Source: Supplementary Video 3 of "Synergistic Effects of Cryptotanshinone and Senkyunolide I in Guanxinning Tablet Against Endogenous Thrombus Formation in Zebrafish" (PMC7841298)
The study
The authors use living zebrafish embryos exposed to phenylhydrazine (PHZ), a chemical used as a thrombosis inducer, to test a herbal tablet (Guanxinning), its two herbs and single compounds, with aspirin as the reference drug.

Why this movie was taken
It is the aspirin condition in a set that also has untreated, PHZ-only and other drug-pretreated embryos. The Tg(LCR:eGFP) embryo has GFP-labelled erythrocytes (green). By the stated protocol, it was kept in PTU to limit pigment, given aspirin (30 µg/ml) from 60 to 84 h post fertilization, washed, put in 0.75 µM PHZ for 12 h, then anaesthetised in Tricaine and filmed on an inverted microscope. Single panel, one embryo, green channel only. 50 frames; the methods give 50 frames per second. No clock or scale bar is visible.

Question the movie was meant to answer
What is the movement and distribution of labelled erythrocytes in an embryo given aspirin before PHZ?

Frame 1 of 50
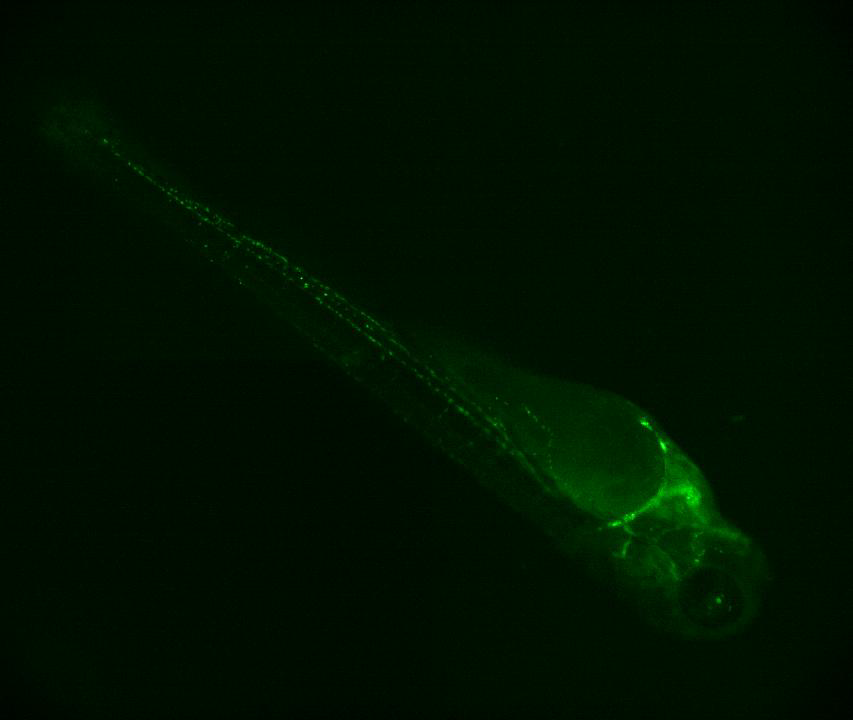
This is the closed circulation of a larval zebrafish at about 4 days. The heart, beneath the throat in front of the yolk, pumps blood through the gill arches into the dorsal aorta; blood returns through the cardinal veins and crosses the front of the yolk to the sinus venosus and atrium. The globin LCR drives GFP in erythrocytes, so the cells themselves trace the flow. Phenylhydrazine is known to oxidise haemoglobin and damage red-cell membranes, making the cells adhesive and procoagulant. Aspirin blocks cyclooxygenase, and so thromboxane-driven thrombocyte activation. The test is whether pretreated embryos keep their erythrocytes circulating rather than trapped in the tail, although thrombocytes and fibrin are unlabelled and any clot must be inferred.

Here erythrocytes fill the venous inflow along the front of the yolk, probably the common cardinal vein, and the curved heart region it joins, so the heart is not starved of cells. Separate cells line two axial tracks, probably the aorta and cardinal vein, nearly to the tail tip, and others sit in vessels over the yolk. No large caudal pool stands out. The bright patches at the ventral yolk edge could be dense flow or stalled cells; one still cannot distinguish them.

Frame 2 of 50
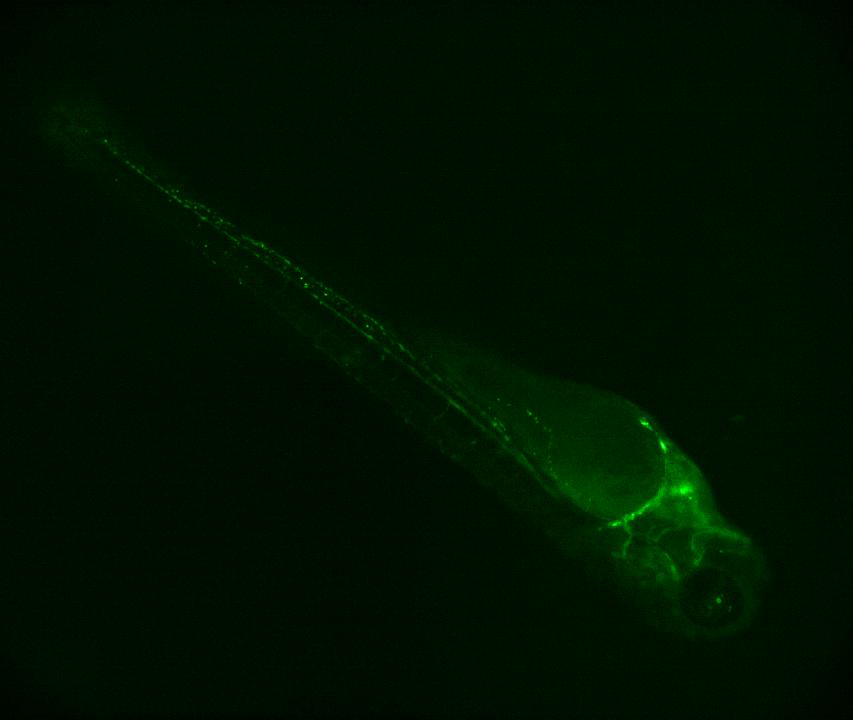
The heart has moved on in its beat and is probably in ventricular systole, driving erythrocytes out to the head and trunk. The far bend of the cardiac loop, packed with cells a frame ago, has largely emptied, while a compact bright pool remains nearer the venous inflow, probably in the filling atrium. The arteries agree: erythrocytes in the dorsal trunk track, probably the aorta, and in several head vessels now smear from separate dots into continuous lines, as cells do when they move far within one exposure. Many cells in the more ventral track still appear as dots, which fits slower, less pulsatile venous return.

Erythrocytes therefore still circulate under a working pump after aspirin and PHZ. The two ventral yolk-edge patches and the small row over the yolk barely shift, so these cells may be slow or stalled, although steady replacement could look the same. So large a cardiac change seems fast for a 20 ms step, so the true frame interval may be longer.

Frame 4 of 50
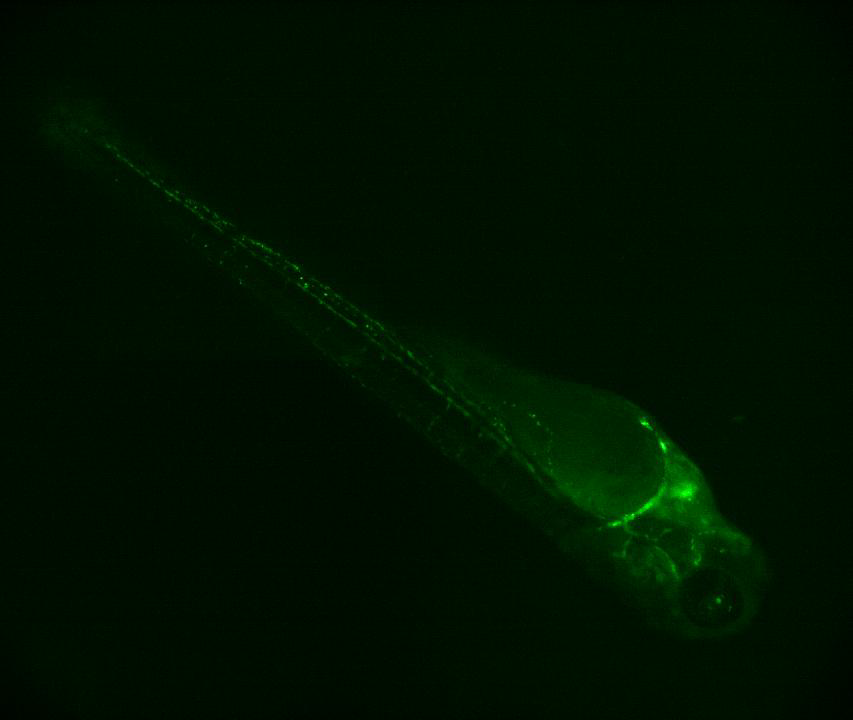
The heart is passing from ejection toward filling, so arterial flow slackens while blood collects on the venous side. Erythrocytes in the head vessels and the front part of the presumed aorta, drawn out into continuous lines two frames ago, have broken up into dots and short dashes: each cell now travels less far during an exposure. Near the heart the reverse happens. The front part of the common cardinal vein brightens into a fuller stream, and the cardiac pool widens, which fits blood entering a relaxing atrium. Atrial relaxation during ventricular contraction is known to help draw blood in from the veins.

The opposite shifts in artery and vein argue against a mere brightness change and show an intact pump coupling outflow to return. Erythrocytes in the row over the yolk do move: the brightest advances a small, even step in each frame, so this vessel, probably a subintestinal vein, carries slow flow. The two ventral yolk-edge patches keep their place and shape through this phase, which favours slow or held cells there, but clotting remains unproven.

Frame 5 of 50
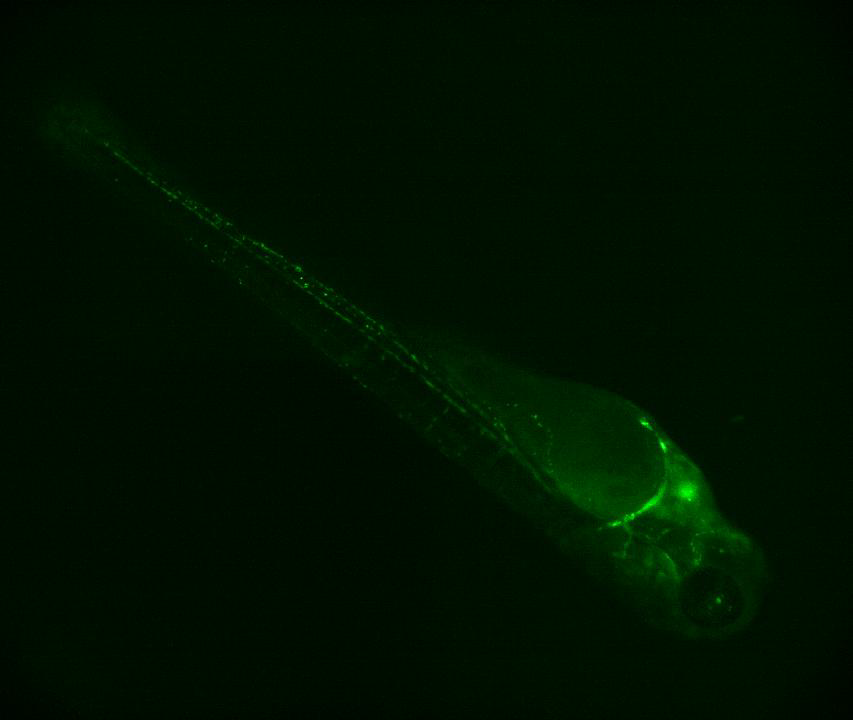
The heart is still filling, with erythrocytes gathering in one chamber. The pool that a frame ago had an arm reaching back toward the yolk has drawn into a compact, rounded mass, probably as blood from the inflow side joins it. I called this chamber the atrium, but without visible walls or valves, early transfer into the ventricle could look much the same.

Venous supply continues: the part of the common cardinal vein nearest the heart carries a broader, smoother stream, while at its rear end a bright granular cluster keeps its brightness and place, so those cells are probably not in the stream. The faint patch near the throat, possibly the outflow tract, has dimmed, and cells in the head vessels and trunk mostly remain dots or short dashes, as expected between ejections.

One small point at the pool's edge stays put while the blood beside it changes shape, so it is probably outside the moving stream. The yolk-edge patches also hold still and, unlike the venous stream, do not flicker as cells pass, which favours stationary cells over steady replacement.

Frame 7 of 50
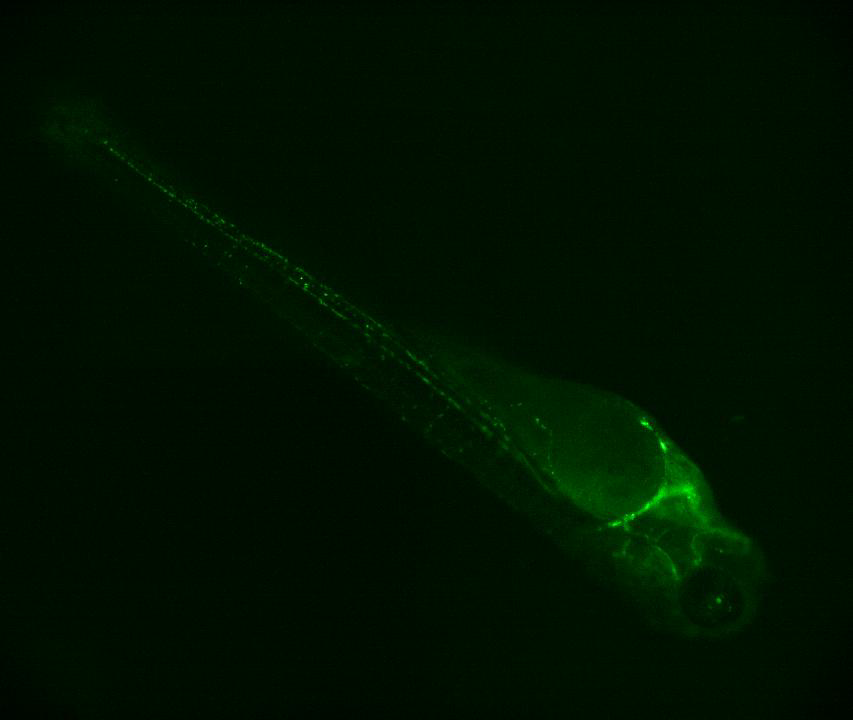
The heart has moved from filling into what is probably a new ejection. The rounded pool of erythrocytes shifts away from the venous inflow into the cardiac bend, where it loosens into a grainy cluster, then opens into a curved stream that runs from the common cardinal vein, around the bend and toward the throat, probably into the outflow tract. This order supports reading the pool as the atrium and the bend as the ventricle it fills. Head vessels that held dots have smeared back into continuous lines, so their cells are moving fast again. Venous blood enters at the same time, as expected if the atrium refills while the ventricle contracts.

The filled bend resembles the first frame, suggesting a cycle of about six frames. At 50 frames per second that would be roughly 500 beats per minute, far above the usual larval range of about 120–180, so the true interval is probably longer.

Most trunk cells remain dots or short dashes, because the push has not yet reached the aorta. The ventral yolk-edge patches stay put through this phase too.

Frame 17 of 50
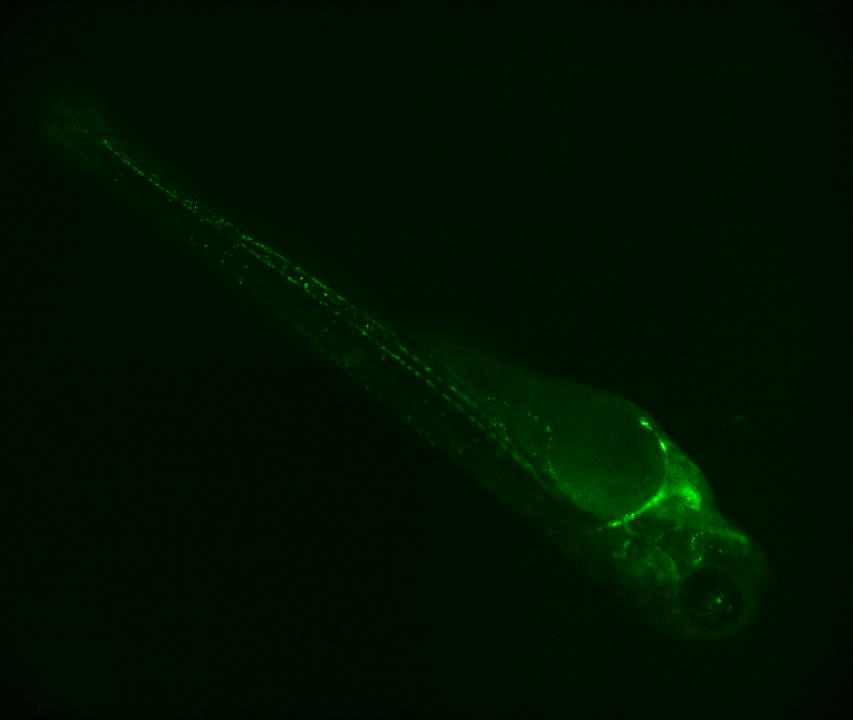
The heart repeats the same beat about twice, with the bend filling every five to six frames. Erythrocytes first gather in a rounded pool beside the venous inflow while arterial cells are still streaking or just slowing. The pool then shifts into the cardiac bend, where it now forms a crescent. This order again fits atrial filling followed by transfer into the ventricle.

Arterial flow is in its slack phase: cells in the vessel near the eye, smeared earlier, now stand apart as beads, as do most trunk cells. The common cardinal vein still delivers a broad stream.

Erythrocytes in the row over the yolk travel forward in file along its curve, so they are in slow transit rather than stuck. The brightest one goes at well under half the pace of cells in the trunk vein and slows as it advances, as expected in a small, low-pressure vein. The ventral yolk-edge patches persist. No caudal pool is building, which fits preserved circulation, although this embryo alone cannot credit aspirin.

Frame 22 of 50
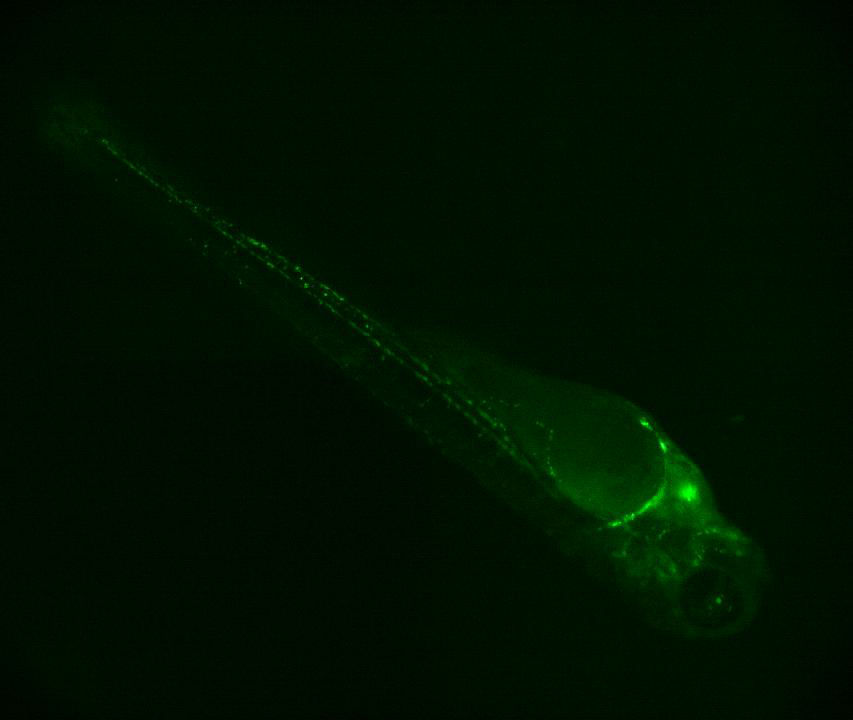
The heart completes most of another visible beat, and the circulation as a whole has not changed state. The crescent of erythrocytes in the cardiac bend, probably the filled ventricle, empties as the outflow region near the throat and the head vessels smear. Meanwhile blood from the common cardinal vein gathers in a short stream that detaches and rounds into the compact pool seen now. Filling beside the inflow during ejection supports calling that pool the atrium; its separation from the vein probably reflects the end of inflow or the start of atrial contraction.

The aorta carries each push tailward: its cells streak along the trunk slightly after the head vessels do, while more cells in the ventral track, probably the vein, stay as dots. Cells near the eye are beads again.

The yolk-edge patches persist and no caudal pool forms, so flow remains sustained, with no sign of progressive trapping.

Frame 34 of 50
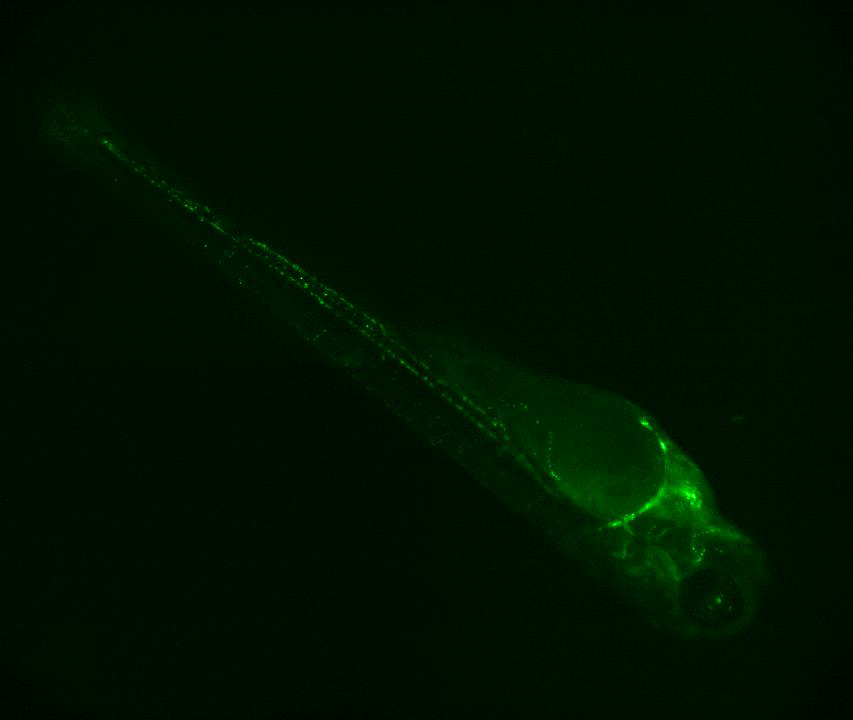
The heart keeps a steady rhythm: about two beats pass, and the rounded pool beside the inflow returns after roughly 11 frames, so each beat lasts five to six frames. Within a beat, that pool, probably the atrium, shifts into the crescent of the ventricle, which empties as head vessels streak. The aorta, on the back side of the trunk pair, then smears into a line as its cells surge tailward, while cells in the vein nearer the yolk move headward at an almost even pace. That delay and loss of pulse are what an outward pressure pulse, damped through small vessels, would produce.

Erythrocytes pass outward along some intersegmental vessels and back toward the trunk vein in others, so these side loops are perfused.

The tail tip changes most. Erythrocytes crowd where the aorta turns into the caudal vein, making a bright cluster there, while others leave headward along the vein. This could be uneven arrival or slowing at the narrow turn; it is not yet clear that it is a plug.

Cells over the yolk keep moving forward and are now denser at the front of their row. The two ventral yolk-edge patches remain unchanged.

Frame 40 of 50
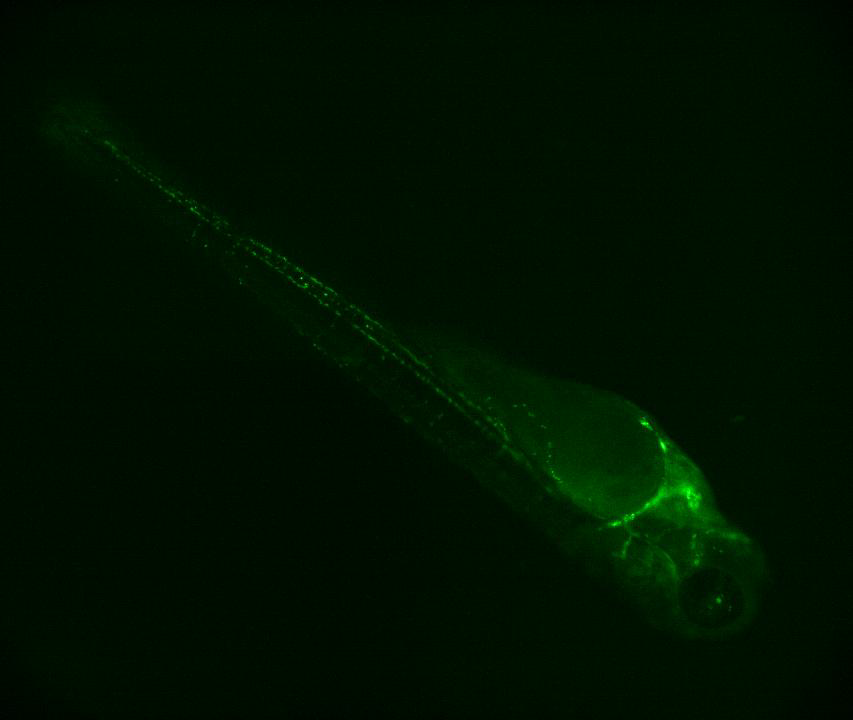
The heart completes about one more beat and comes back to nearly the same state, so pump and circulation are holding steady. The crescent of erythrocytes in the cardiac bend, probably the filled ventricle, empties while head vessels streak. The aorta smears about a frame later, and blood meanwhile collects beside the inflow, probably in the atrium, before refilling the bend. Because these phases follow in order over five to six frames, the beat seems adequately sampled. If this heart ran at a usual larval rate of 120–180 beats per minute, frames would be some 60–90 ms apart rather than 20 ms; a slower heart would mean longer still.

The crowd of erythrocytes at the tail tip is dispersing. The bright cluster at the turn from aorta to caudal vein has thinned, and cells farther forward in the vein keep moving headward, so this was a passing jam or a dense group of cells rather than a clot.

Erythrocytes in the row over the yolk remain dense at its front end, where they probably slow before draining toward the liver or heart. The two ventral yolk-edge patches still do not clear, so local stasis remains possible there.

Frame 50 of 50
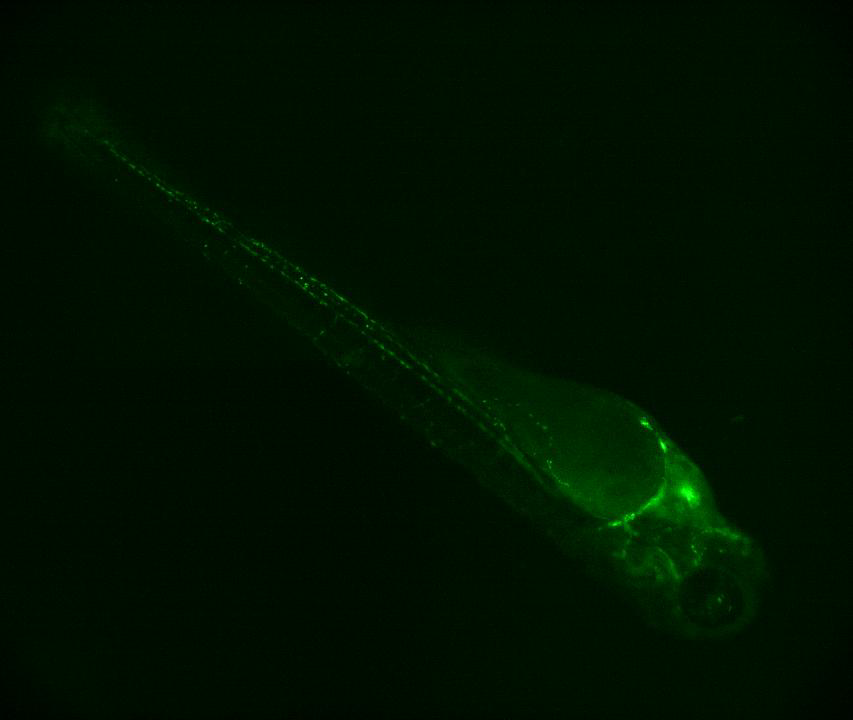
The heart ends the clip as it began, driving a steady, repeating circulation. The erythrocyte crescent, probably in the ventricle, empties as the head vessels streak; the aorta smears about a frame later. Meanwhile the common cardinal vein feeds a stream into the probable atrium, which separates and rounds into the pool seen now. Cells near the eye are beaded again, as expected in slack arterial flow. The clip holds about nine such beats, with no visible weakening.

Erythrocytes still pass through intersegmental vessels, and the tail-tip crowd has cleared, with cells turning from aorta to caudal vein. A few separate dots between the caudal artery and vein never move; they could be resident blood-forming cells, held erythrocytes or pigment cells.

The ventral yolk-edge patches never clear. Neither they nor the faint line joining them to the inflow brightens or flickers with the beat, as the venous stream beside them does. They are therefore probably stationary cells rather than a flowing vein seen edge-on, though whether they are trapped erythrocytes or another fluorescent cell is unknown.

Erythrocytes thus remain widely distributed and mostly moving. That is compatible with aspirin protection, but one embryo cannot show it.

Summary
The heart drives GFP-labelled erythrocytes around a closed loop: out through the head vessels and aorta, then back through the trunk vein and common cardinal vein. In each beat, cells collect in a rounded pool beside the inflow, probably the atrium (frame 4), then move into a crescent at the cardiac bend, probably the ventricle (frames 17 and 34). As that empties, cells in the head vessels streak, and the aorta follows about a frame later. Aortic cells surge tailward at several times their slack speed, while cells in the vein return headward at a nearly even pace. Without labelled walls or valves, the chamber names remain provisional.

The bend fills at about frames 1, 7, 12, 17, 23, 28, 34, 39, 45 and 50, or roughly nine regular beats of about 5.6 frames. At 50 frames per second that would exceed 500 beats per minute. A typical larval rate of 120–180 would imply 60–90 ms per frame and a clip of about 3–5 s, but the true interval is unknown. The pump did not visibly weaken. Erythrocytes crowded at the tail tip around frames 31–38, then cleared by frame 42.

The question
The movie answers this largely for distribution. Erythrocytes move in pulses through the heart, head and aorta, turn at the tail tip, return along the vein, and pass outward and back through at least six intersegmental vessels. Cells over the yolk advance slowly in file, probably in a subintestinal vein, which is known to carry blood back toward the heart [PMC4401649]. Exceptions are the two ventral yolk-edge patches, a cluster at the rear of the common cardinal vein and scattered caudal dots, which do not move.

In the paper's PHZ-only movie, bright stationary erythrocytes pack the tail and the heart region is faint; PHZ-induced aggregation in caudal vessels is also known in larvae [PMC12298986]. In its untreated movie, denser streams fill both axial vessels and intersegmental vessels along the trunk. This embryo lies between: it has no lasting caudal pool, but sparser blood than the untreated fish. With one embryo per condition, this fits aspirin protection but cannot prove it.

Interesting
The ventral yolk-edge patches keep their place, shape and brightness through every beat: they vary by under 1%, while the comparably bright venous stream varies by about 9%. They are probably stationary, and no similar patches stand out at the ventral yolk edge of the untreated embryo. They could be trapped erythrocytes that aspirin did not spare, or another fluorescent cell. Confidence is high that they do not flow, low on identity. A second erythrocyte reporter or photoconversion would decide; a fibrin or thrombocyte reporter would test for clot.

Trunk erythrocytes are sparse enough to resolve as separate dots, whereas untreated streams are nearly continuous. PHZ is known to cause haemolysis, so aspirin might preserve flow without preserving cell number; patchy GFP expression or focus could look the same. Confidence is low. Cell counts and o-dianisidine staining in siblings would help.

The untreated heart takes about 2.7 frames per beat, half the 5.6 here. If both movies share one frame interval, this heart beats about half as fast. Different recording rates, or too few frames per beat in the untreated movie, could mimic that, and in 48-hour embryos heart rate was reported to stay fairly steady at low to moderate tricaine [PMC1955438]. Time-stamped recordings of treated and untreated siblings would settle it.

